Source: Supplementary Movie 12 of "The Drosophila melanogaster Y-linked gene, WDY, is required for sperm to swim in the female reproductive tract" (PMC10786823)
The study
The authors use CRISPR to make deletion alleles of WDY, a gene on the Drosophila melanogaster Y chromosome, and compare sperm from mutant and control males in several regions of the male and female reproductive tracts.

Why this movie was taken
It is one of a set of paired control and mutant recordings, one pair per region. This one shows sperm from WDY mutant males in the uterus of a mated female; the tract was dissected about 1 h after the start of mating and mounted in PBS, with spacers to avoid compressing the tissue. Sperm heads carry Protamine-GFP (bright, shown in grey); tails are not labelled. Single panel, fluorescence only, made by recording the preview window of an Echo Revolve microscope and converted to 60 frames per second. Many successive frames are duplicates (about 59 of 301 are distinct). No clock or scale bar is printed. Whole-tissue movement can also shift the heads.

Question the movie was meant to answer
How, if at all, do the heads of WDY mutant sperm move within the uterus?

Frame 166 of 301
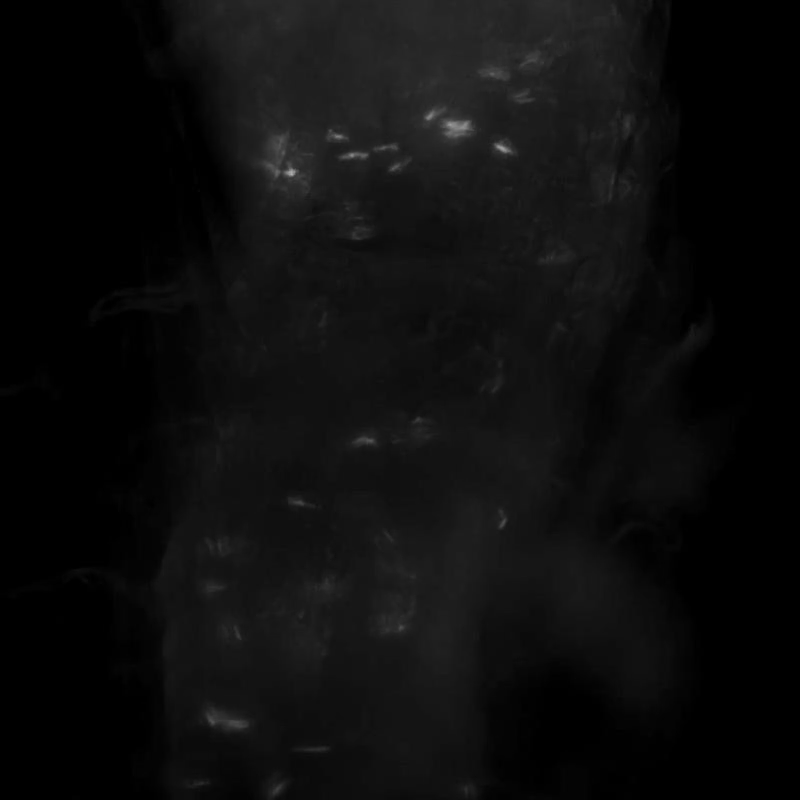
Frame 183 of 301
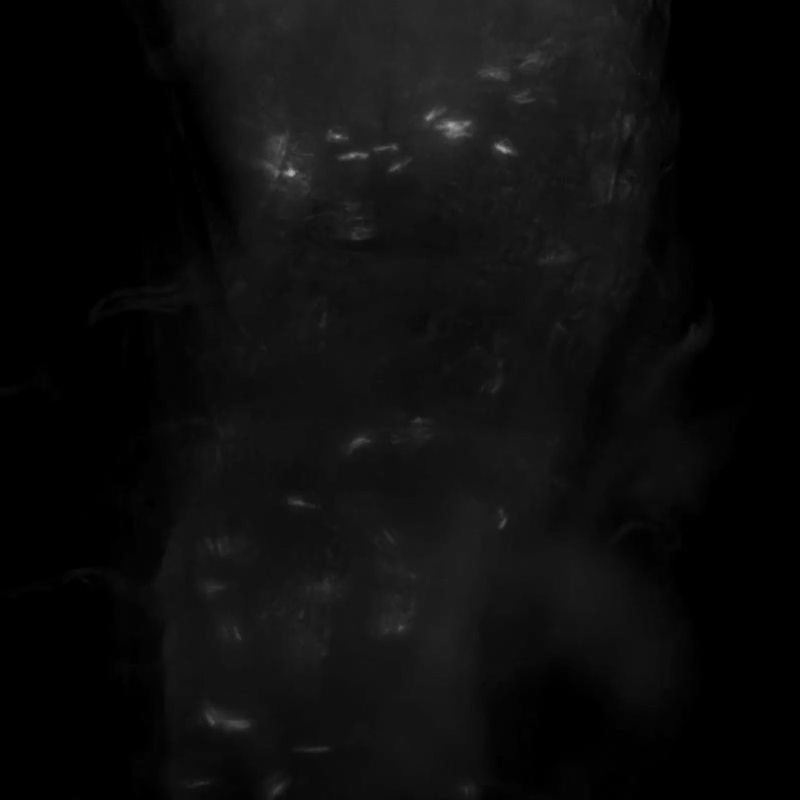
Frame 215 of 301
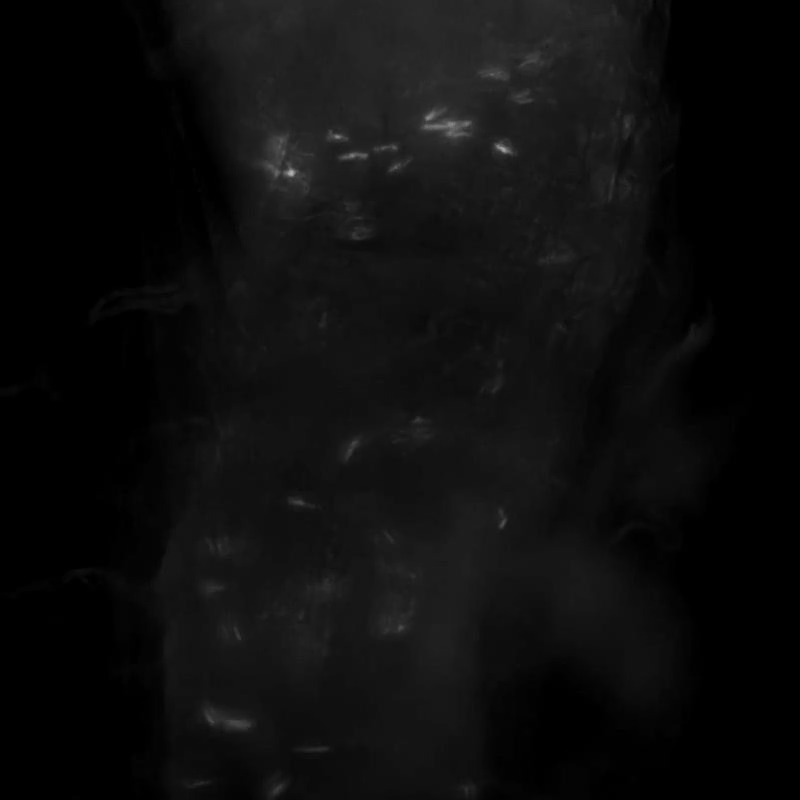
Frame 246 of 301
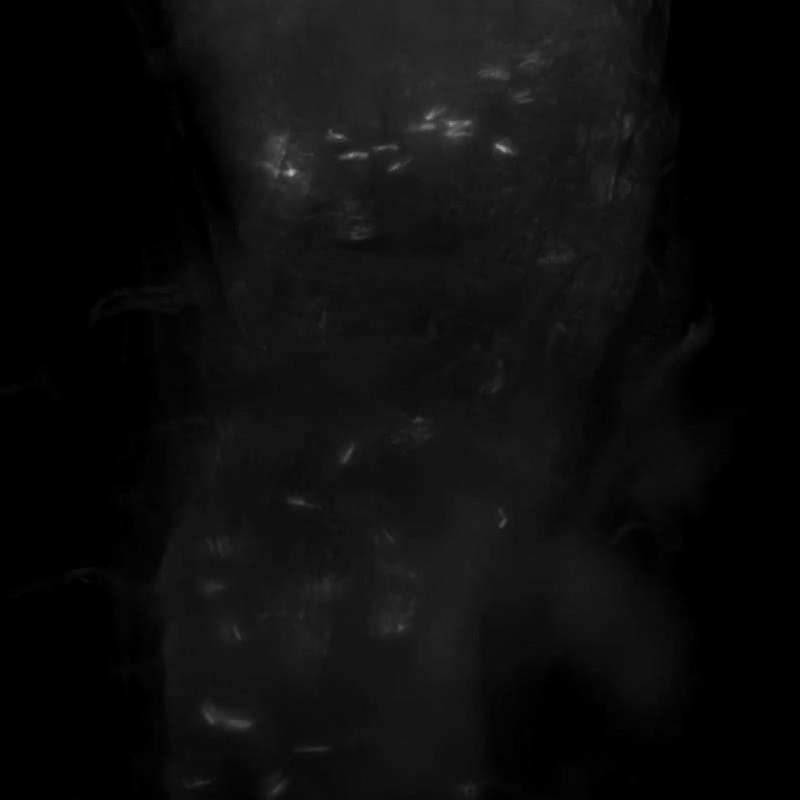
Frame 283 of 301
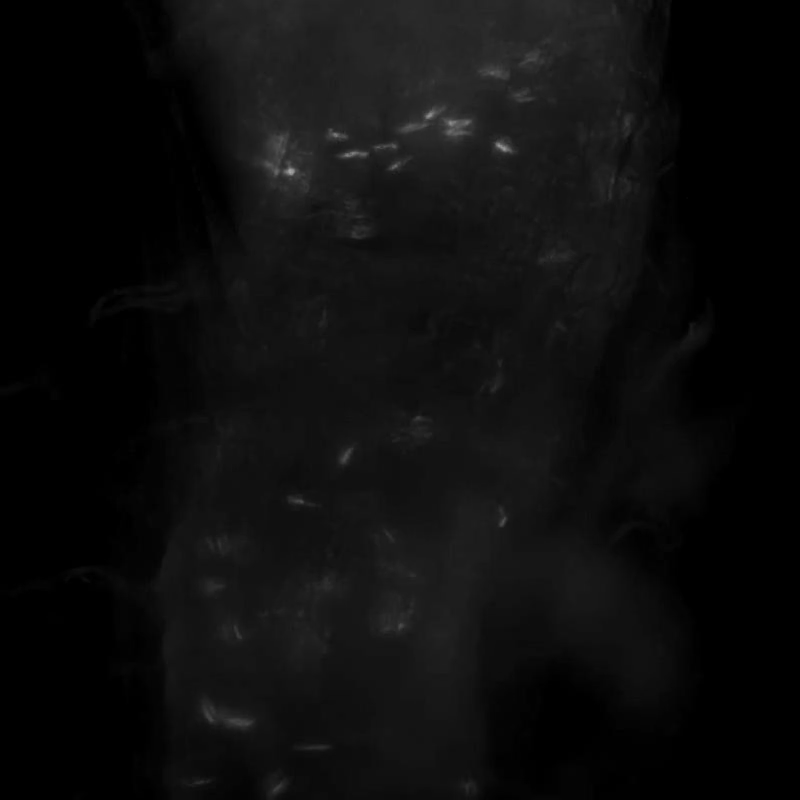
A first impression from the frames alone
A still sperm head starts moving abruptly, turns a corner, then stops. Seen: the head keeps its place and near-crosswise orientation for about the first half of the movie. It then dips at one end from about frames 152-166, swings steeply by about frame 220, slides briefly and holds to the end. Its neighbour and the wall do not follow. Inference: mutant sperm may be intermittently active rather than permanently motile or immotile, so a short recording would undercount capable cells. The episode could also be release of elastic tension in a coiled or tangled tail, which would give one excursion and then rest.

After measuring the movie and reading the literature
Mutant sperm head starts, turns, and stops
In the uterus of one mated fly, one mutant sperm head that had been still for about 2.5 seconds slid roughly one head length around a bend and came to rest again while the tissue around it stayed put; what moved it could not be seen.

What cannot be settled comes first: tails are unlabelled, no treatment or longer recording exists, and this is the only WDY uterus movie. The cause of the event, and whether it is special to mutants, are untested.

The event itself is real: one head of 36 tracked bright peaks, in one movie. It moves only 1-1.7 px over the first 150 frames (about 2.5 s of file time), then slides about 27 px, roughly one head length, turning about 60-65 degrees, and settles by about frame 270. Five tissue patches, including the striped neighbour, move less than 0.8 px during this time; a whole-tissue shift of up to 2.4 px comes only at the very end. Of the 36 peaks, 22 stay within 2 px; the other 14 mix real movers with tracking errors.

The head does not swing about a pivot. Its travel follows its long axis within about 5 degrees in all 8 bins of the event. In the female tract 220 of 222 wild-type sperm moved with the head trailing the tail, so a head towed along its tail's path should look like this. That fits its own beating tail, but also passive tension or a tug from another sperm. I tested the speed profile: exponential recoil fits with 0.7 px error, an active-type slide with 0.6 px, too close to choose. A second head at bottom left begins shifting at about the same time, which leans slightly towards a shared pull. I put active towing at about 50% and a passive cause at about 43%.

The inference of intermittent activity is weak. Another mutant head glides throughout the movie, about 105 px, so one movie contains a start-stop head, a continuous mover and many still heads. In control and PRY uteri my search found one possible pause each at best, neither secure, so control absence is not shown.

The sampling caution holds for this one head: scored in the opening 60 frames, it would count as still. The paper says heads 'appeared motionless', yet Fig. 3ji plots most of five WDY uteri with '1-2 sperm moving', and a reviewer had 'lack' of swimming softened. Fig. 3j looks like a rotated crop of this movie that leaves our head out. Tracking covered 60 frames; the window used for the category scores is not stated. The contrast with control, where many heads move, is untouched.

Verdict: a true, modest, undescribed episode within a class of rare movers that the authors already plot.

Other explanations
(1) Passive release of a bent or tangled tail, or a tug from another sperm's tail or mucus, about 43%. For: one excursion then rest; exponential relaxation fits almost as well as an active slide; the bottom-left head begins shifting at about the same time; sliding along the axis is expected for a passively pulled head too. Against, weakly: early slow motion from frame 152 precedes the fitted recoil onset (165), and speed has two peaks, but display updates are irregular. (2) Tissue movement: at most 0.78 px against 27 px, about 3%. (3) Codec, focus or display artefact, about 2%: continuous path over many updates. (4) Two heads, one fading as another appears, about 2%: one continuous blob.

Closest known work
PMC10786823 (opened), nearest: same movie; reports rare moving mutant heads per uterus. Left as new: only the timing and curved path of one head. PMC9915733 (preprint, opened): same claims, 'lack of swimming'. PMC3098850 (opened): amo mutant sperm in the uterus still swim tail-first, more slowly, heads tracked; same kind of assay and storage failure, different gene; pauses not described in the passages read. PMC5765343 sheepish (passages read): motile sperm that fail storage; motion measured on dissected sperm, not on heads in situ. Searches for pausing in Drosophila sperm found nothing closer.

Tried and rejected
Drift, keyframe, focus and identity-swap explanations tested and rejected. My first argument that the speed profile speaks against recoil was tested by fitting and withdrawn: recoil 0.7 px rms, active-type curves 0.6 px. Automated late-starter search in control and PRY recovered the known case (frame 170) but most other hits were false, so no rates are claimed. A global frame-difference threshold failed to find distinct frames.

